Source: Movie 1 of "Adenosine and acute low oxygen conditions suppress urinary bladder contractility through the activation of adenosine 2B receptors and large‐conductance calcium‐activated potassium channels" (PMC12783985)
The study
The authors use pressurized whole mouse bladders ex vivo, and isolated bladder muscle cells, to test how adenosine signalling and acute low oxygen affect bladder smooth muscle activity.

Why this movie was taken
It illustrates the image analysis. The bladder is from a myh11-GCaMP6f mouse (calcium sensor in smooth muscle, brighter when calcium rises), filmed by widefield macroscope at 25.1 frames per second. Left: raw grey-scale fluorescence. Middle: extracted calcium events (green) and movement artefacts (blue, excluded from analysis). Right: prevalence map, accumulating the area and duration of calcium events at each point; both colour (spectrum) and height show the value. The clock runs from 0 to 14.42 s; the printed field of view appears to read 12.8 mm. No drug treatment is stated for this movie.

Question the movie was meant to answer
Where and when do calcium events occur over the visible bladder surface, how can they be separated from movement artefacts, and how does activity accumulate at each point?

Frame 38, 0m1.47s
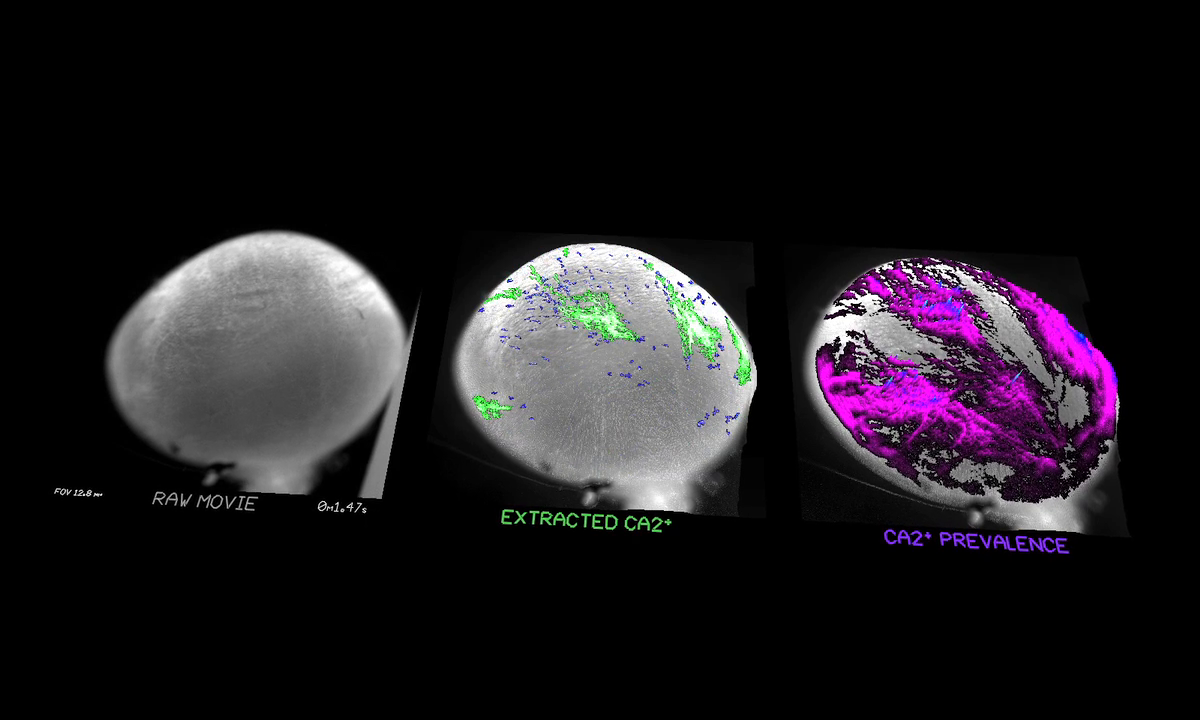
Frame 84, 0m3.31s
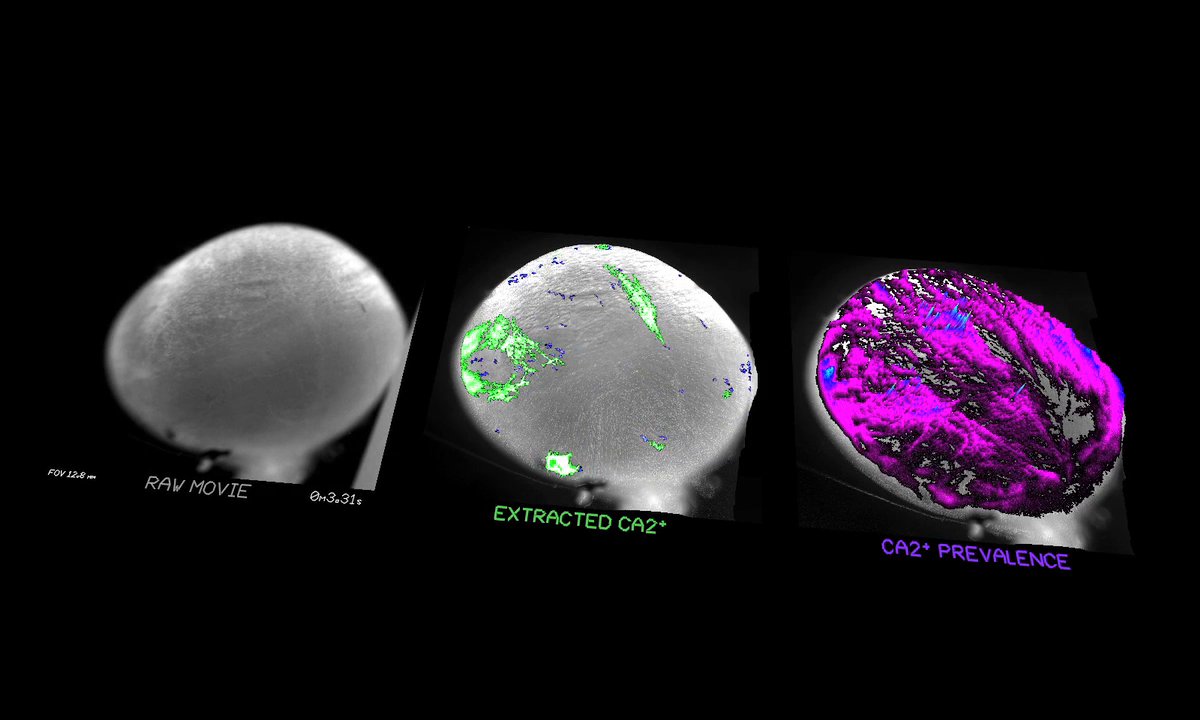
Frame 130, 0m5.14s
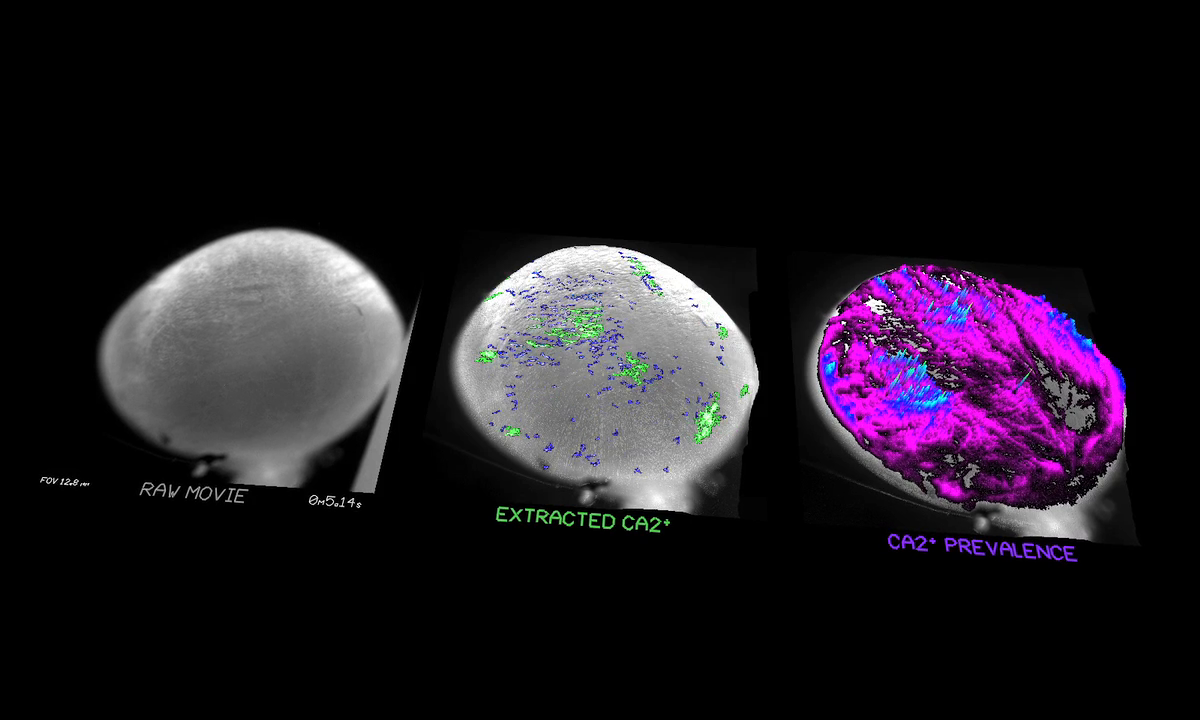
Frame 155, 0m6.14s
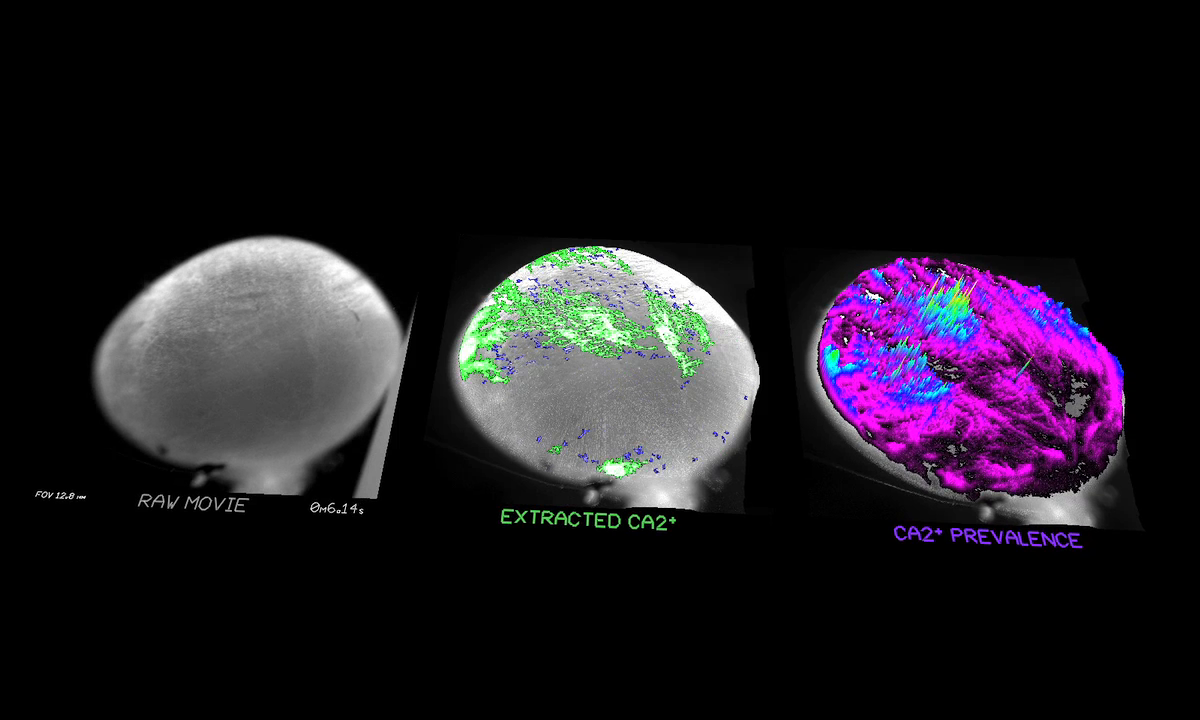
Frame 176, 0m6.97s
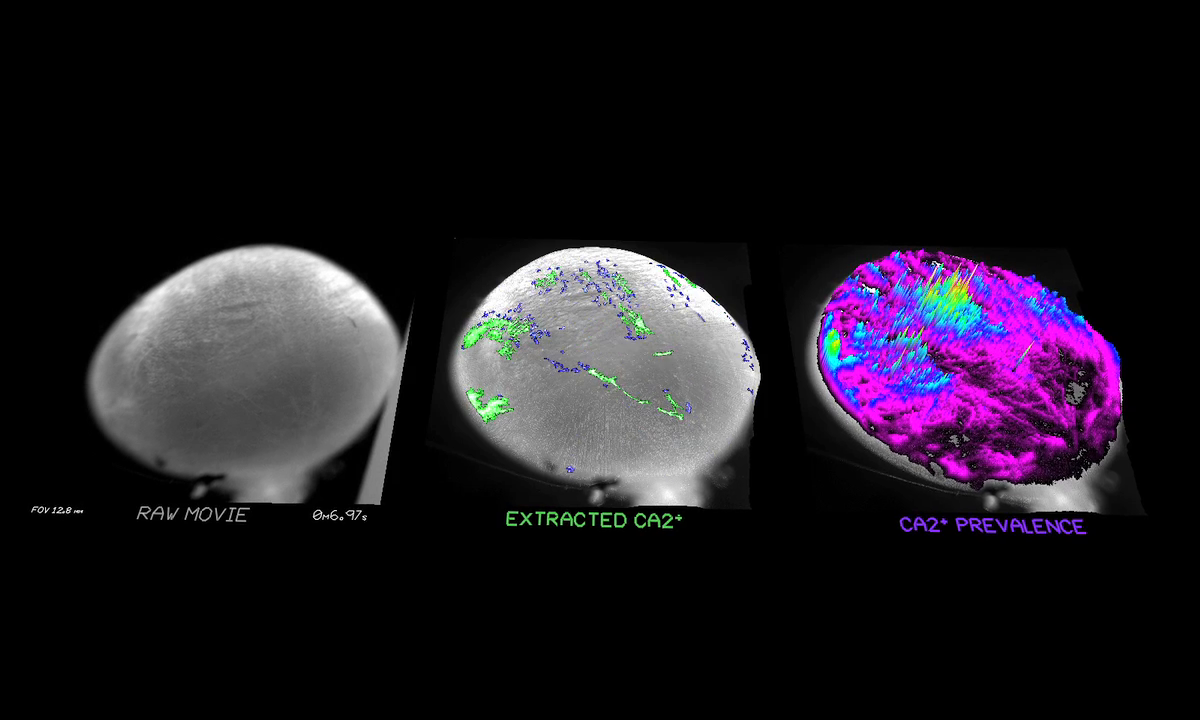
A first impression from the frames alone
A repeated ordered route, upper wall to near flank to mid-wall, compatible with a slow circulating wave. Seen: activity shifts in the same order about four times: upper wall 1.5-2.0 s, flank 2.9-3.3 s, mid-wall 4.1 s; upper wall 5.3-6.2 s, flank 5.7-7.0 s, mid-wall 7.4 s; upper wall 9.0-9.6 s, flank 9.9-10.3 s, mid-wall 10.8 s; upper wall 12.4-13.2 s, flank 13.6 s, mid-wall 14.4 s. The second cycle is the least clean, because upper wall and flank overlap and a separate lower-flank patch contributes. After the 4.1 s visit, activity reaches the opposite lower flank and the upper mid-wall before the upper wall fires again, which would nearly close a loop. Inference: this could be re-entry, a hidden source feeding the upper wall, or coupled oscillators locked in a fixed phase order. It suggests more order than several independent pacemakers. The silence near 11.7-12.2 s argues against a loop lying wholly on the visible face.

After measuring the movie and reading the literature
Calcium bouts sweep one bladder flank in order
In one recording of one isolated mouse bladder, muscle calcium activity moved from the left flank into the middle of the wall in all four bouts seen, about every four seconds, but only one of three returns looked like a closed loop, and two other bladders showed no reliably repeated order.

What could not be tested comes first. The opposite face, the full 80 s recording and any pacing or cut are unavailable, so cause and mechanism stay open. All counts concern one recording of one bladder.

Seen: after removing rendered camera tilt, activity comes in bouts about four seconds apart. The flank leads the left mid-wall in 4 of 4 bouts, by half-maximum (0.84-1.79 s) and by fixed threshold; the fourth bout is cut off. Raw brightness follows the event mask (r 0.83-0.94; 0.18 in a mostly inactive box). The front moves right and down at roughly 2-4 mm/s in projection, with a poor fit in the fourth bout (R2 0.53). Newly active tissue usually borders recently active tissue, 83% against 42% for time-shifted frames. This leg is real spread.

The upper-wall-to-flank leg is weaker. Delays run from 1.87 s to one frame, and by threshold the flank leads in 1 of 4 bouts. That looks more like shared onset than travel.

The circulating wave is not supported. Only 1 of 3 returns looks connected. The second falls to 1.7% of the face active; the third crosses over half a second with essentially no events, followed by restart at five separated sites. One measurement cuts against leaning on this silence: raw brightness in the upper box already rises within it. So a visible-face loop is strongly disfavoured, not excluded, and a hidden-side circuit is untested.

Is the order more than similar rhythms? Over the whole face, yes against independently phased blocks (rho 0.44 against 0.12, p = 0.003). In the left half, where the route lies, the test is not decisive (p = 0.10), and the right half is weak. Three complete bouts, with windows chosen from the same data, cannot settle phase locking.

Repeats: 0 of 2 independent bladders show reliable order. One of six pairs in bladder B under PSB 603 reaches 0.68 and one pair in bladder C 0.41; the rest are low. Both carry an A2B antagonist. Movie 2 baseline is the same recording.

The source's Figs 2 and 6 show recurrent bouts without activation order. Its peer review file maps six sequential waves from a relatively stable site and says no two were alike, with haphazard timing relative to other sites. Rat bladder work reports focal initiation and longitudinal spread. The best reading, about 65%, is multi-focal initiation with slow local spread and a preferred direction on one flank: a new case of a known kind.

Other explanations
1. Re-entry confined to the visible face: 1 of 3 returns looks connected; the other two cross a minimum of 1.7% and a silence of thresholded events. Strongly disfavoured rather than excluded, because sub-threshold brightness rises in the silence. About 3%.
2. Re-entry through the hidden hemisphere: untestable here, one hemisphere imaged. Near-simultaneous upper-wall and flank onset in bouts 2 and 3, and scattered restart, do not favour a single circuit. About 7%.
3. Hidden or edge source, or common drive, starting upper wall and flank together, then spreading inward: fits onsets at 5.2-5.4 and 9.3-9.4 s, not the 1.87 s delay in bout 1. About 13%.
4. Phase-locked coupled oscillators: for, all-tile p = 0.003; against, left-half p = 0.10, weak right half, 0 of 2 other bladders. About 9%.
5. Tilt, movement or threshold artefact: tilt removed; raw brightness follows the mask (r 0.83-0.94). Against dismissing it fully: wall thickness and movement at the rim can bias edge onsets, and blue movement particles reach about 10% of area near 0-1 and 5-6 s. About 3% for the whole sequence.

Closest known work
Nearest: PMC12783985 (source; opened, with its peer review file). Same: repeated waves from a stable site, variable spread, same preparation. Left as new: only that in this recording flank leads mid-wall in 4 of 4 bouts with measured delay and direction.
PMC6335571 (opened, passages): isolated whole rat bladder; movement starts at dome and base and spreads longitudinally, one part before the next. Same: focal initiation and ordered spread. Differs: wall movement, not calcium; no flank-to-mid-wall route in the passages read.
PMC13134435 (opened, passages): review; action potentials pass between detrusor cells by gap junctions, and the bladder lacks coordinated regular rhythm. It cites Hammad 2014 on macroscopic electrical propagation in guinea pig bladder (reference seen, not read).
PMC3033037 (Kanai 2007): not in the open collection, unread.
Searches gave no bladder re-entry title; the key mapping papers could not be read, so absence is weak evidence.

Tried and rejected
- Re-entry on the visible face: sector-time maps around three centres show one near-complete turn.
- Movie 2 baseline as a repeat: same recording.
- Consistent order as proof of coupling: blocks keeping their own rhythm already give rho 0.23 in the left half; observed 0.45, p = 0.10.
- Upper wall as a fixed leader: fails in 1 of 4 bouts by threshold.
- Whole-trace cross-correlation from the upper wall: best lags -2.39 s (lower flank) and -2.15 s (mid-wall), ambiguous in a cyclic signal.
- One period from autocorrelation: peaks scatter from 3.75 to 7.45 s, including 6.89 s for the mid-wall; upper mid onset intervals are 4.6, 4.1, 3.6 s.
- First-coverage growth as an identity test: only r = 0.53; accumulated growth used instead.

